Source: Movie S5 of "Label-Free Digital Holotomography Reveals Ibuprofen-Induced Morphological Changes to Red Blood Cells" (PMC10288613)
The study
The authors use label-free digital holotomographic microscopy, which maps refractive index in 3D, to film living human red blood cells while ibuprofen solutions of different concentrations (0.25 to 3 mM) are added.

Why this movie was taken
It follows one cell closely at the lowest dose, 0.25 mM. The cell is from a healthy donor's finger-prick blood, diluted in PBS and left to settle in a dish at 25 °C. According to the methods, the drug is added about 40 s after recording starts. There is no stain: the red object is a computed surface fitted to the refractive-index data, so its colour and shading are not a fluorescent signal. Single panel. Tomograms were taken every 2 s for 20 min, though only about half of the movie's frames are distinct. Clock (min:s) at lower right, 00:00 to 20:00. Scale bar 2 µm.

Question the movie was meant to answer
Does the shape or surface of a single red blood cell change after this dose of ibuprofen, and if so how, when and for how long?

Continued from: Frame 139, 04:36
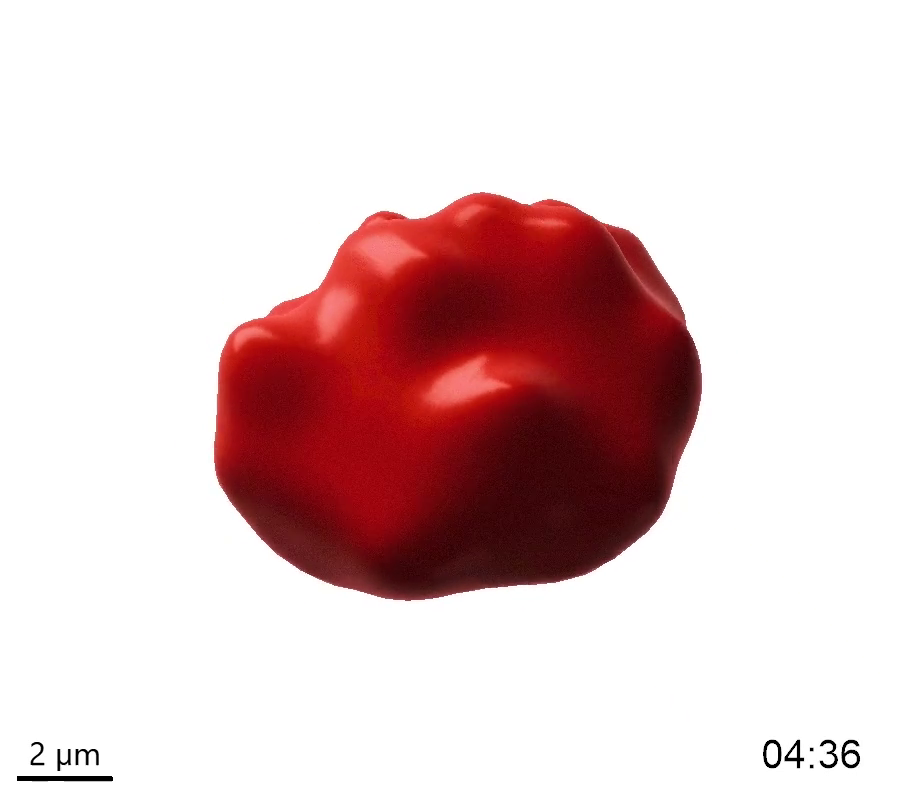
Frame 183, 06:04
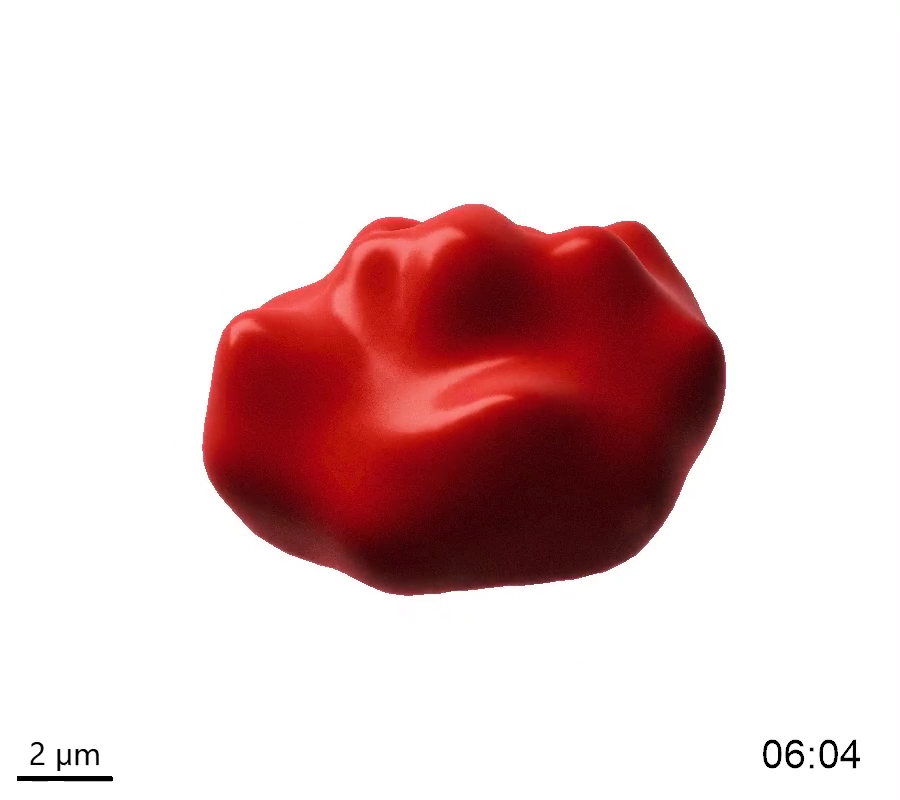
The red cell is spreading and flattening while staying crenated, a shift from compact echinocyte back toward a bumpy disc. It widens steadily, by about 7% over 88 s, while its apparent height falls by about 4%, so much of the width lost during the early drawing-in has returned. The same cell's plan-view diameter grows by about 5% in the companion field recording, so turning alone cannot explain this. The near-flank crest lengthens into a smooth ridge, and the hollow behind it becomes broader and more trough-like, resembling part of a rim beside a depression.

The far knobs stay distinct, and the one that looked low at 04:36 stands clear again. From about 05:20 the shoulder beside the side rim carries a separate small rounded knob, whose shaded near face could be mistaken for a pit; seen from above it is part of a thick cluster of knobs. The surface is therefore not simply smoothing.

Slow ibuprofen passage to the inner leaflet could be easing the outer-leaflet excess and letting spectrin elasticity flatten the cell; this is a guess. Without volume data, swelling cannot be judged, and a true biconcave dimple has not returned.

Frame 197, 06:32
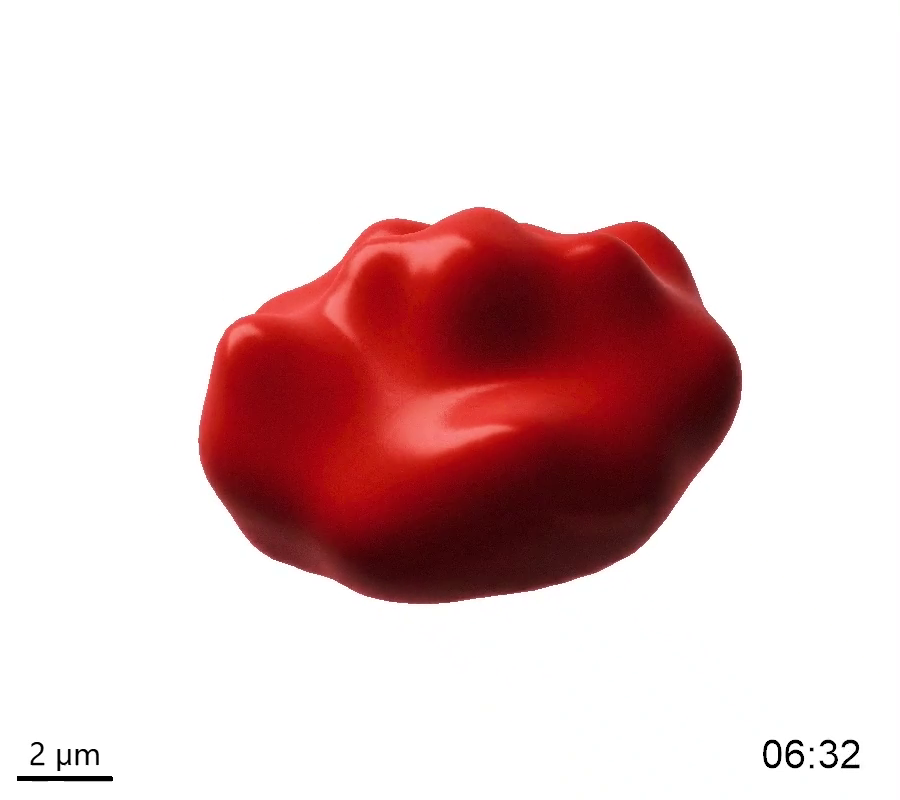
The red cell is still spreading, but now mostly by pushing out one side of its rim while it stays crenated. It widens by another 4%, nearly all between 06:08 and 06:24, then holds. The rim lobe opposite the shoulder with the small knob extends furthest and becomes more angular, as the flank below it slopes inward. Over the same period the near-flank crest sinks step by step, by about 6% of the cell's width in this view, leaving a lower, gentler ridge, while the far knobs shift only slightly.

Membrane and haemoglobin-rich cytoplasm are therefore probably moving from the near flank into the side lobe as spectrin yields locally. Apparent height does not fall further, so the flattening noted at 06:04 has not clearly continued. The plan-view diameter of the same cell grows by only about 1 to 2% in the companion field recording, so a slight roll may account for part of the widening seen here. The small knob on the shoulder changes little. Partial easing of the outer-leaflet excess remains possible, but the persistent knobs show no recovery to a biconcave disc.

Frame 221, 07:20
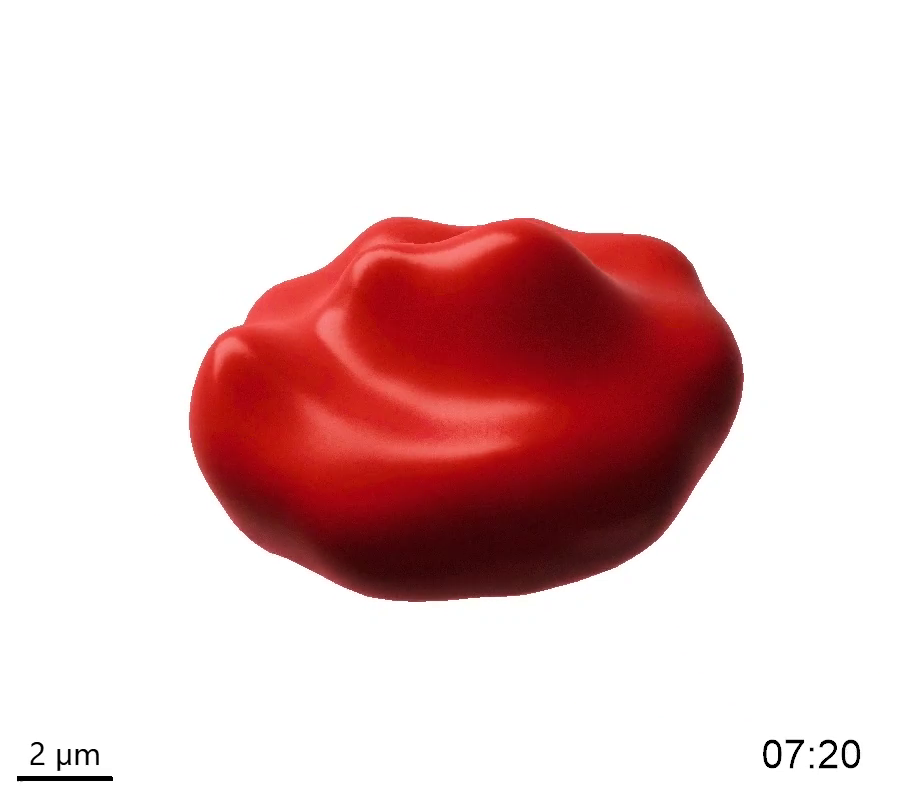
The red cell is simplifying its upper surface by fusing separate knobs into larger ones while its outer rim stays knobby. It changes little until about 06:48. Between 06:56 and 07:04 the small knob on the shoulder and the large central knob lose the groove between them and become one long, flat-topped mound, and a small bump beside them disappears. Seen from above in the companion field recording, a cluster of four or five thick spots fuses into a single elongated ridge in the same seconds. By 07:12 the mound begins to reshape, with a broad peak at one end and a smaller one at the other, and this persists to 07:20. The near-flank ridge now curves continuously around the mound, like part of a disc's rim around a central rise.

Fewer, broader curves are what easing outer-leaflet excess would produce, possibly as ibuprofen crosses inward and spectrin elasticity pulls out tight bends. The cell is about 3% lower and 2% wider here, and its plan-view diameter grows by about 3%, so it is still spreading. This strengthens the case for partial reversal, but a raised centre is the opposite of a dimple, so it is not yet a discocyte.

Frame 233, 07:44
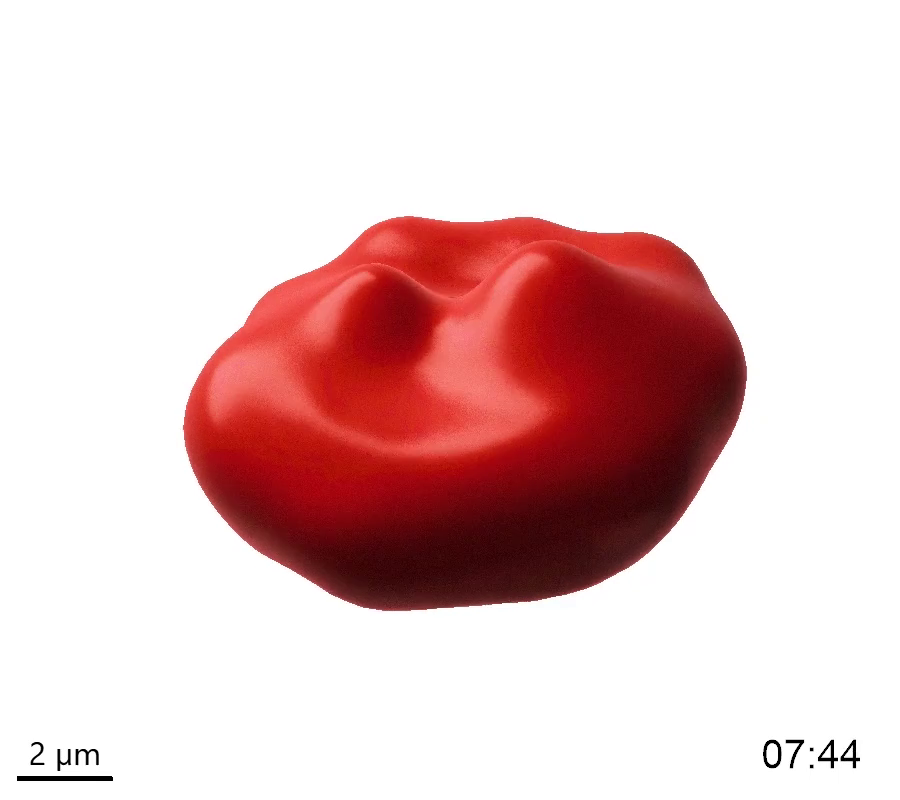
The red cell is starting to open its centre again: the fused mound on its upper face splits into two separate knobs, and a hollow appears behind them. From 07:28 to 07:40 the saddle between the two peaks deepens, and by 07:44 it is a clear valley. The knobs sink less, exposing a hollow between them and the far rim. In the companion field recording the thick bridge between the knobs is gone by 07:40 and a thin region opens beside it, so the hollow is not just a change of view. The narrow ledge on the near flank persists until 07:40. By 07:44 it has merged into a broad, crescent-shaped hollow, while the pointed side lobe has rounded into the rim.

Membrane is probably being exchanged between neighbouring folds, with spectrin elasticity relaxing some bends as others tighten. The deeper valley, the thinning centre and the rounder rim together fit partial easing of outer-leaflet excess, with cytoplasm moving from the middle back toward the rim. Outline dimensions change by only about 2%, so spreading here is slow, and the two remaining knobs show that crenation has not ended.

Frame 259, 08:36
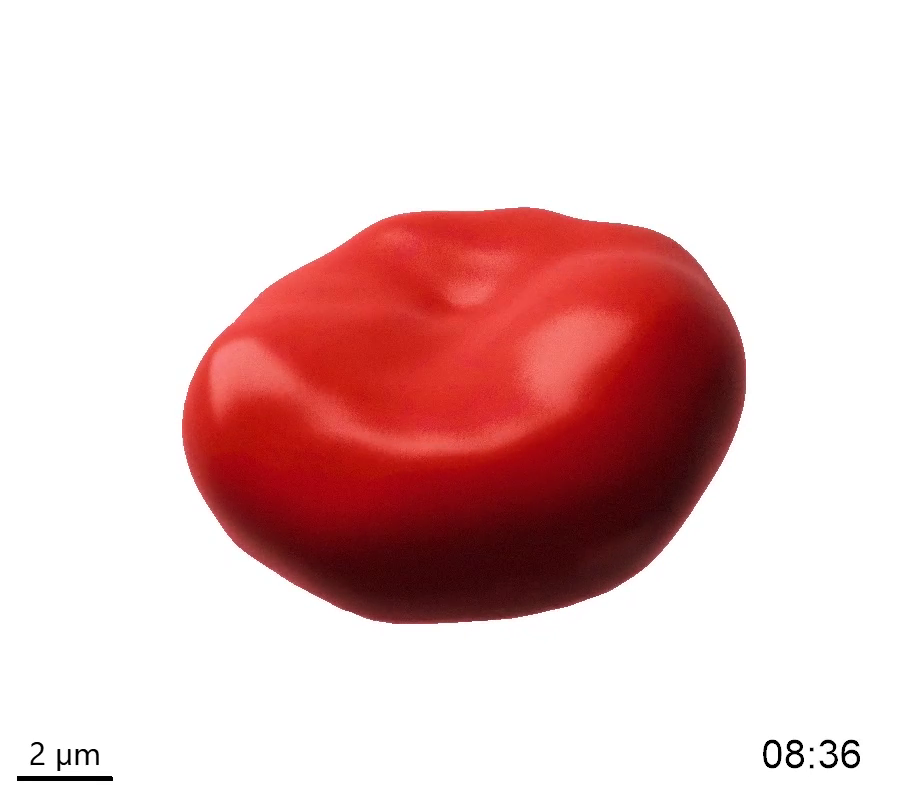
The red cell is relaxing toward a disc: it loses both upper-face knobs, one after the other, and a smooth rim now curves around a broad depression. The knob beside the side rim widens, shifts outward by 08:00 and has merged into that rim by 08:08. Its neighbour holds as a sharp crest until about 08:24, then drops into a rounded rim mostly within one 4 s step, by 08:28, and is smoother still at 08:36. Both losses are quick after minutes of slow rearrangement and resemble an elastic snap, with a fold giving way once the stress holding it out falls below what spectrin and bilayer bending can resist.

Outer-leaflet excess is probably easing, as ibuprofen crosses inward or as the added drop mixes and local concentration falls; the movie cannot separate these. Width is unchanged while apparent height rises about 4 to 5%, so slight tilting may expose more of the face, but it would not erase both knobs, and both also vanish in plan view in the companion field recording. The small off-centre pit and uneven far rim mean recovery is incomplete.

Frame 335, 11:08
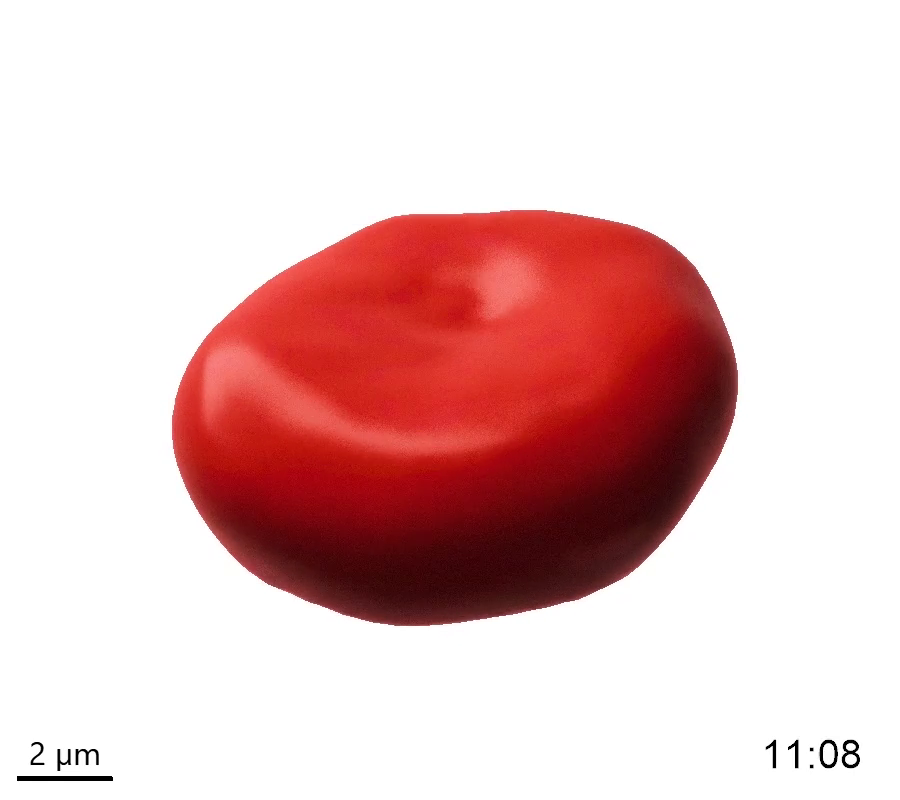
The red cell is settling into a smoother, slightly lopsided disc, with the fast part of its recovery apparently over. The last swollen fold of the upper face, between the hollow and the side rim, flattens by about 08:44 and does not rise again, and the scallops of the far rim become fainter. No new knobs form, and width and apparent height stay within about 1 to 2%. In the companion field recording the plan-view diameter also levels off, at about 7.8 µm, so the spreading has ended.

The hollow takes a different form at almost every time point: faint at 09:04, a sharper funnel at 10:16 and 10:40, softer at 11:08. These forms change from one 4 s step to the next and show no trend. In plan view the thin centre lies close to the cell's middle, about as central as at the start, and its signal stays steady, so the hollow's apparent place toward the far rim comes mainly from seeing a shallow dimple obliquely, and its changing outline probably from surface fitting to a thin centre.

Persistent loss of outward folds fits further easing of outer-leaflet excess, whether by drug redistribution or dilution. Because the dimple is clearly shallower than at the start, recovery is still partial.

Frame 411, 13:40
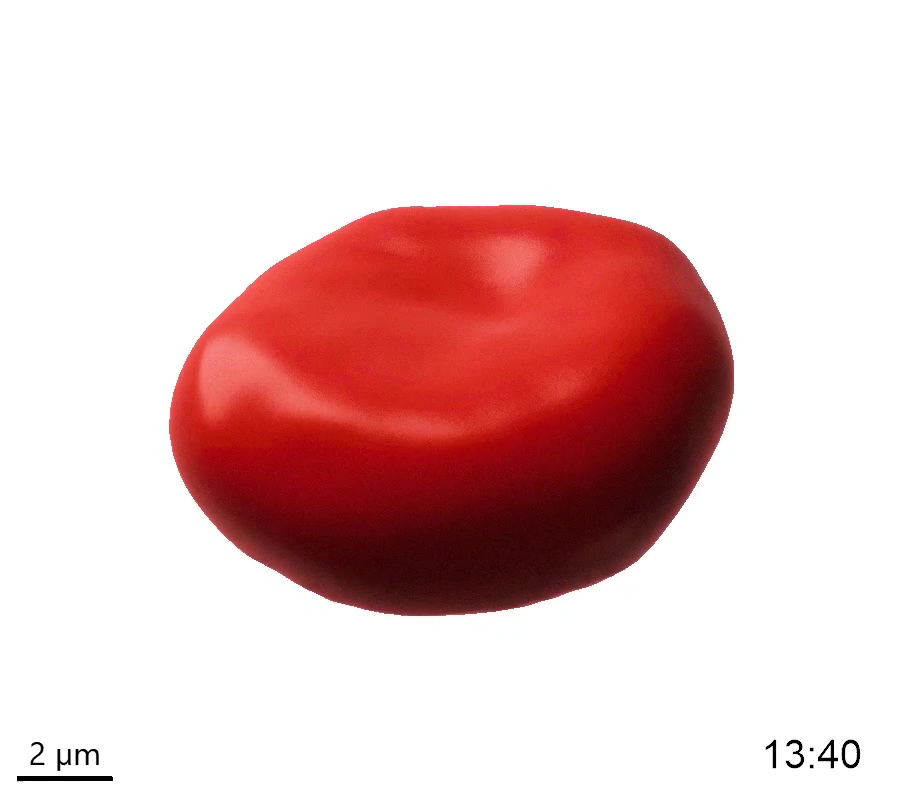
The red cell is holding its slightly lopsided disc shape for another two and a half minutes, neither growing new bumps nor completing its return to the starting discocyte. Width and apparent height stay within about 1.5%, and the whole cell drifts by only 1 to 2% of its width, so there is no sign of further spreading.

Only the hollow's outline keeps changing, between pointed funnel, wider funnel and shallow depression. It does so within single 4 s steps, and the shallow look at 13:40 is one such moment, between funnels at 13:36 and 13:44. There is no lasting switch between shapes. In the companion field recording the thin centre's refractive-index signal varies by only about 2%, as it did before the drug, so most of this is probably flicker and surface fitting rather than slow movement of the membrane. A faint dent on the near rim also comes and goes.

Recovery has therefore probably reached a plateau, with a dimple that is present and roughly central but shallower than before. Some ibuprofen may still bias the bilayer, or the membrane and skeleton may have settled into a slightly different resting shape; the movie cannot tell which.

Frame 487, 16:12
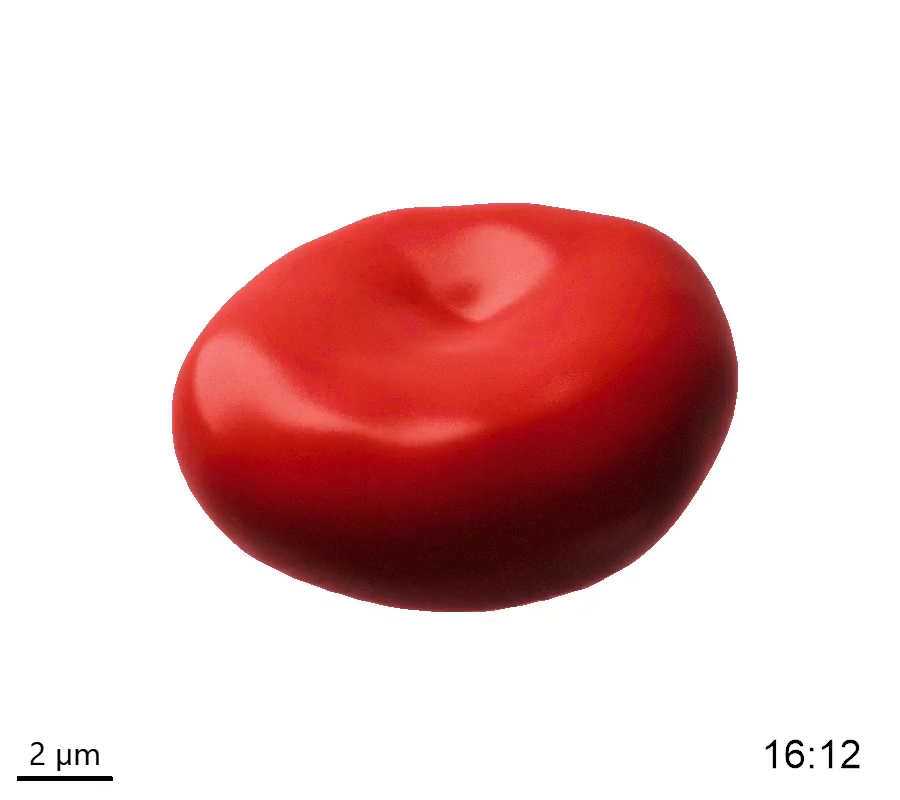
The red cell remains on its recovery plateau as a slightly lopsided disc, with no visible lasting change. Its hollow still varies between funnel, bowl and a funnel with a small pit, as at 16:12, but these forms replace each other within seconds and lead nowhere. The thin centre's refractive-index signal in the companion field recording is as steady as before, so the dimple itself has probably neither deepened nor filled.

Width and apparent height stay within about 1%, and no knobs return. The lower rim looks more evenly rounded at 16:12, but it varied before this, so lasting smoothing is not yet secure. Crenation has not resumed, so the outer-leaflet excess probably remains below what is needed to raise bumps. The dimple stays shallower than at the start, so recovery remains incomplete; residual ibuprofen or an altered resting shape could explain this.

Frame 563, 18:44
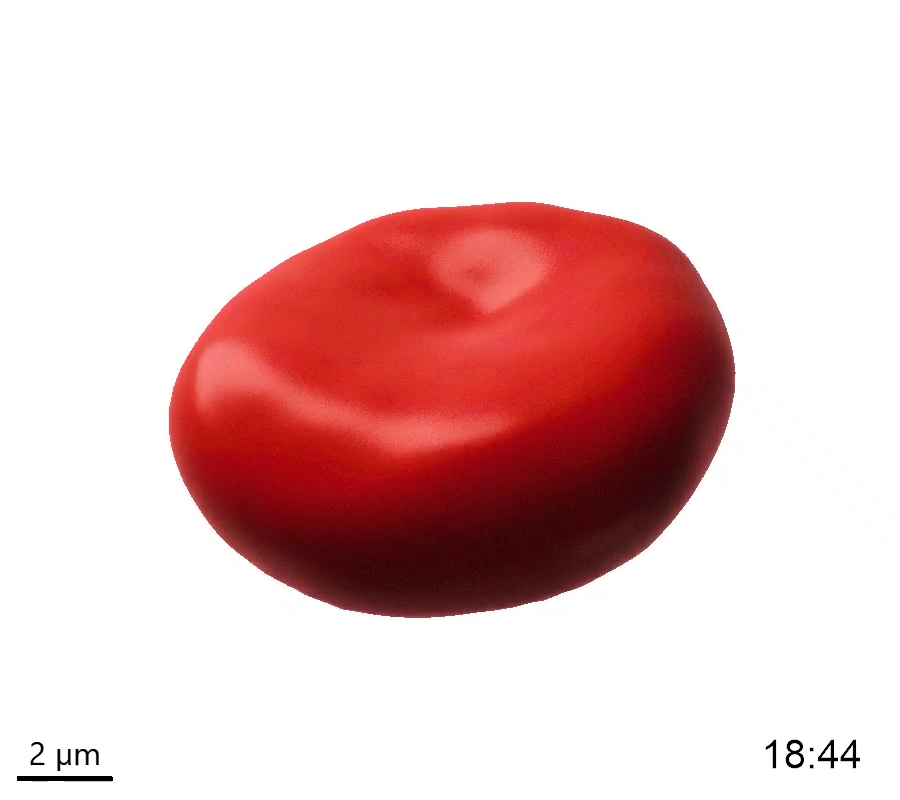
The red cell stays on its recovery plateau as a slightly lopsided disc, now about ten minutes after its last large upper-face knobs collapsed. Its width is unchanged, its apparent height varies by less than 2%, and no bumps return, so crenation shows no sign of resuming and the cell no sign of spreading.

The hollow never disappears, and its outline keeps varying from one 4 s step to the next: it looks small and round at 18:44, but is a wide funnel just before and just after. With no trend, this remains flicker and surface-fitting noise around a thin centre, not a sequence of resting shapes. The more evenly rounded lower rim at 16:12 did not last, as shallow corners come and go there.

The dimple's failure to deepen makes slow completion of recovery within this recording less likely. The cell has probably reached a new balance of bilayer and spectrin forces, whether through residual ibuprofen or an altered skeleton; ageing in PBS could also contribute.

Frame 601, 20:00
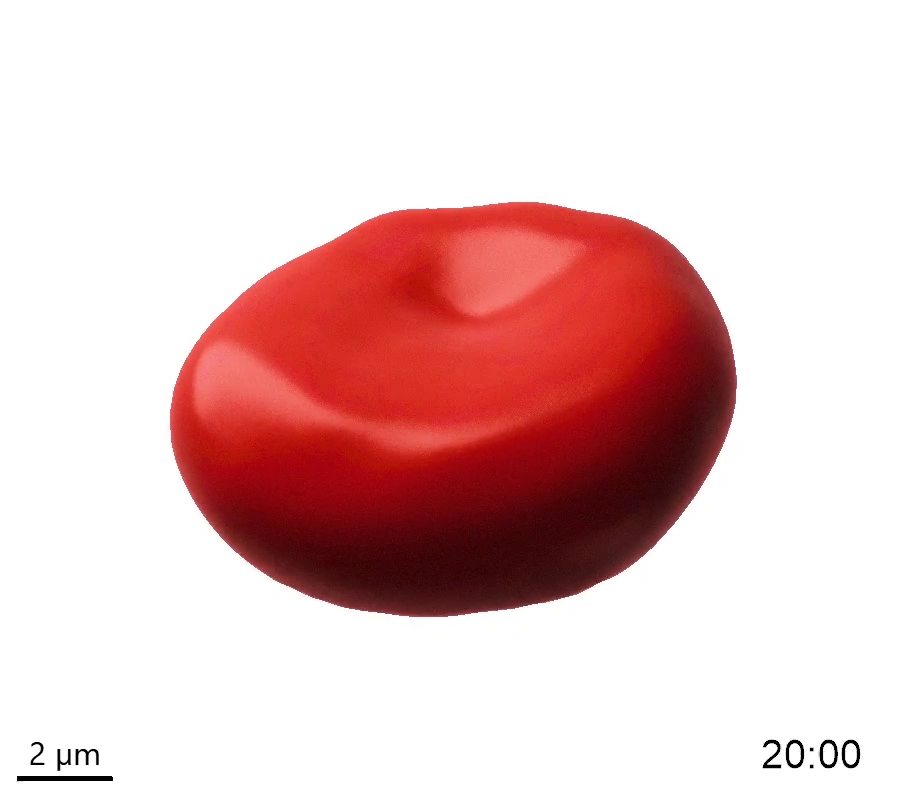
The red cell ends the recording on its recovery plateau, as a slightly lopsided disc with no returning bumps. Its width and apparent height are the same as at 18:44. The hollow keeps flickering between forms and is a distinct funnel at 20:00. A slight rise on the near rim at 19:20 is gone by 19:36, so it is fluctuation, not renewed crenation. The thicker rim holds its form.

Over the whole movie, this cell crenated within seconds of the probable drug arrival, stayed bumpy for about eight minutes, then largely smoothed without regaining its deep dimple. In the companion field recording of the same cell it ends about 6% wider than it began, with a roughly central but shallower dimple. Its neighbours crenated at the same moment, and four of the ten complete cells there still carry distinct knobs at 20:00, so the speed of recovery differs between cells. Transient outer-leaflet expansion by ibuprofen, later eased by inward movement or dilution, fits this course. However, without a vehicle control the movie cannot exclude effects of the added solution, or show whether the remaining change is permanent.

